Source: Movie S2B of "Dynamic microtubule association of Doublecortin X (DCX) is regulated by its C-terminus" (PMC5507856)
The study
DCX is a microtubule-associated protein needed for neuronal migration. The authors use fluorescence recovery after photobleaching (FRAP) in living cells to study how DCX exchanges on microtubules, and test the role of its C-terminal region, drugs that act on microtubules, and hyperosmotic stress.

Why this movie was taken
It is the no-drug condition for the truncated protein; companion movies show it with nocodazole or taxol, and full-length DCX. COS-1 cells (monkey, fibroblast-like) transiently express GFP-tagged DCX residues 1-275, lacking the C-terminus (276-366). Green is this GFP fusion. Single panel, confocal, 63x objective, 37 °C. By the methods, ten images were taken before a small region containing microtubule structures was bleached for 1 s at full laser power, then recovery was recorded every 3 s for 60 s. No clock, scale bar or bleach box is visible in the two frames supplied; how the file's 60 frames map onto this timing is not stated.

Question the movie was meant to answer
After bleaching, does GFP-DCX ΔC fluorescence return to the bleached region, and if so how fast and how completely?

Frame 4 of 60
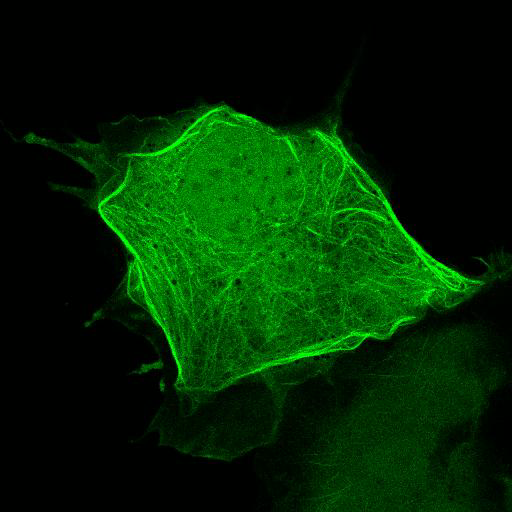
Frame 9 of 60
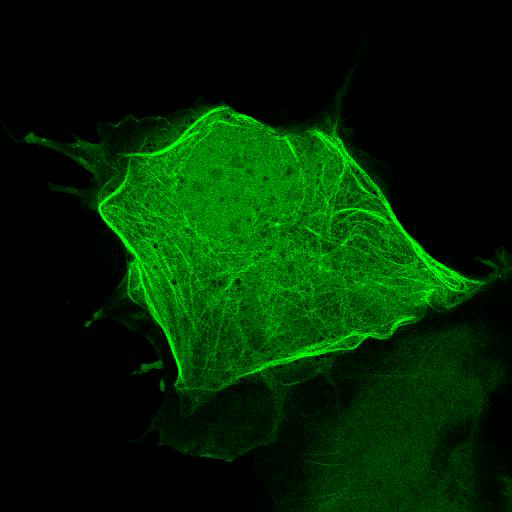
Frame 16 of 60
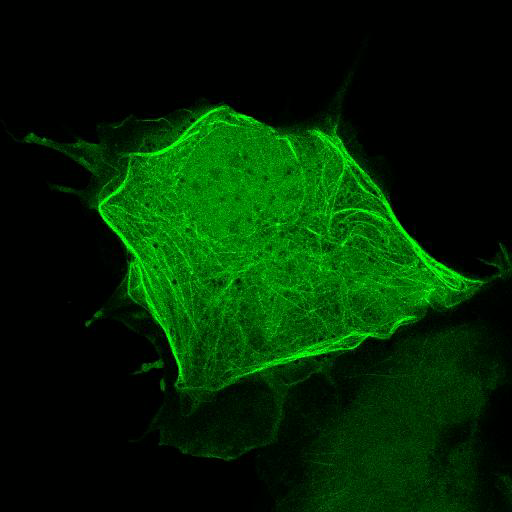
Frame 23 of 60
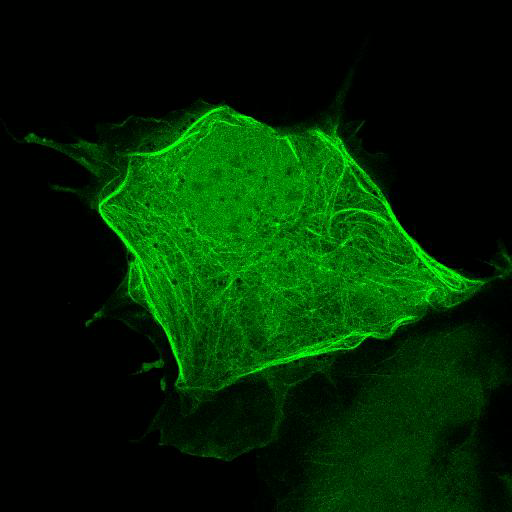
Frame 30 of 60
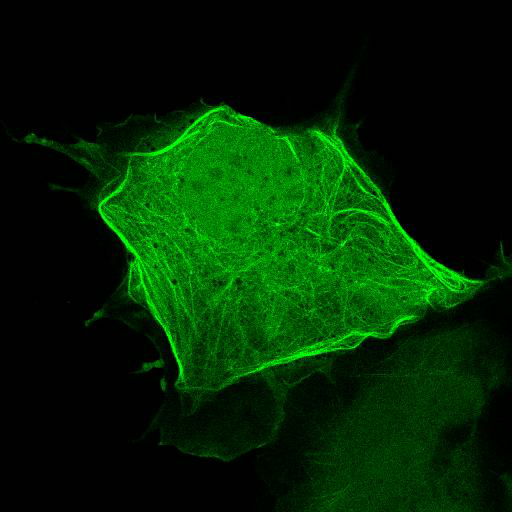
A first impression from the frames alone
Two stretches of one bundle behave differently: the bleached core stalls at about a third of its contrast while the adjoining part rebounds, and the border stays sharp. Seen: at frame 4 the inner stretch drops to about a quarter of its contrast, reaches about a third by frame 9 and stays flat to frame 53. The outer part dips only slightly and is nearly back by frame 9. The border between them does not visibly blur or travel. Established: if bound DCX exchanged with the cytosol at one rate along a bundle, both parts should recover with the same kinetics, and extensive sliding along the lattice would blur the border. Inference: quick recovery just outside the spot argues against uniformly tight binding. It makes local loss, cutting or displacement of filaments by the full-power laser more plausible, or else a local change that blocks rebinding. If so, the plateau would be wrongly read as an immobile DCX fraction. The outer dip is small, so its rebound could partly be noise or the local background refilling.

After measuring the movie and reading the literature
Bleached bundle stays dark beside a bright stub
In one bundle of one cell, a laser-bleached stretch of about 2 micrometres regained only about 15% of its lost label while the adjoining part dimmed for one frame and rebounded, behind a sharp border that did not move; bundles in the three other cells opened with the same protein regained much more.

The decisive tests, tubulin imaged through the bleach, a second bleach of the same stretch and a dose series, are not in this file, so the cause is untested. What is seen concerns one bundle in one cell.

Truncated DCX labels a wavy bundle beside the nucleus, and the bleach at frame 4 removes the label from a short stretch. Against the cytoplasm beside it, that core falls to 0.19 of its contrast, reaches 0.32 by frames 6-7 and stays there, restoring only 15% of what was lost. The surrounding cytoplasm refills. The adjoining part dips to 0.80 for one frame, lower than any of 49 later frames, and is back at once. The border moves half a pixel and does not blur.

The simplest account is geometry: the core was inside the bleach box and the outer part was not, as Fig. S1D shows. Any slowly exchanging label gives a fixed border, as a tubulin bundle also does. This account has a weakness. If only 15-31% of the protein exchanged everywhere, the outer dip should be 3-6%, not 20%; the dip implies an exchanging share of about 1.08, with a wide range of 0.46-1.67. That supports the reader's view that binding is not uniformly tight. It rests on one frame, it would fail if the dip were a reversible GFP dark state, and neighbouring filaments gave mixed results.

Other cells also count against a general property of the truncation: 3 of 3 other delta C movies, two of them drug- or sorbitol-treated, do not stall this deeply. They were bleached less deeply at frame 4, so they are not matched. A local effect of light is my leading cause at about 0.35, ahead of uniform immobility at 0.3 and a pre-existing local difference at 0.2. Cutting is unlikely: the stub does not retract and a dim strand remains on the old track. Crosslinking or blocked rebinding would leave no such sign and is not excluded.

The source paper (PMC5507856) is the nearest work. It reports 'compromised maximal recovery', about 0.72 pooled and 0.85 for this condition's curve, and prints the dim core in Fig. S1D without comment. Its number averages the whole box; by that measure this movie gives 0.77-0.85. What is left as new is that the bundle itself regained far less than its box. Timing is uncertain, 1 s or 3 s per frame.

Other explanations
1. Ordinary FRAP geometry with one uniform mixture of fast and near-immobile delta C along the bundle; the outer part was simply outside the box. About 0.3. For: Fig. S1D places the box edge at the break; sharp fixed border as in the tubulin movie; paper reports incomplete recovery. Against: a 15-31% exchanging share predicts a 3-6% outer dip, not 20%; other delta C bundles recover.
2. Core was already different before the bleach (tighter binding, thicker two-strand segment). About 0.2. For: same dip argument; uneven core patches. Against: the core boundary coincides with the box edge; paper finds no bundle-thickness effect.
3. Reversible GFP dark state or stray light making the outer dip, which would remove the evidence for exchange there. About 0.1. Known for GFP (PMC4169462). In the tubulin movie structure outside the box did not dip (1.05-1.08), but that bundle is 66% saturated, so the control is weak. Neighbouring filaments gave mixed results: 14-25 px away 0.87 then 0.91-1.00; 25-35 px away 0.89 with no clear rebound.
4. Focus change or drift. About 0.05. Onset exactly at the bleach and neighbours unchanged argue against it.

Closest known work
Nearest: PMC5507856 (source, opened). Same cell and bleach; incomplete box recovery reported and the dim core printed in Fig. S1D. Left as new: the bundle-only plateau (15% of loss restored) against a box average of 0.77-0.85, and the comparison with the adjoining part.
PMC9122500 (opened): cites the source for higher affinity and slower accumulation without the C-tail; no live bundle FRAP in the passages read.
PMC13619133 (opened): GFP-tau FRAP in COS-7 cells and neurons, recovery in seconds; no stalled segment in the passages read.
PMC4169462 (opened): GFP photoswitching artefacts in FRAP.
PMC4611486 (opened): light slows microtubule growth and can destroy cytoskeleton; different illumination.
PMC8352597 (opened): DCLK1 tail and microtubule binding; different protein.

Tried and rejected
My first report ranked ordinary geometry at 0.6; the placebo and exchange-share test counted against it and I lowered it to 0.3. Drift or focus. Displaced bundle. Sliding or spreading along the lattice. Late slow recovery of the core. Ring contrast in the sorbitol movie is unreliable because the cell moves about 12 px. Tubulin edges shift the same way by 2.7 and 4.7 px: translation and slight narrowing, partly saturated. Neighbour-filament dip: mixed, does not clearly support general fast exchange. Literature searches found no direct match; they cover titles and abstracts only.

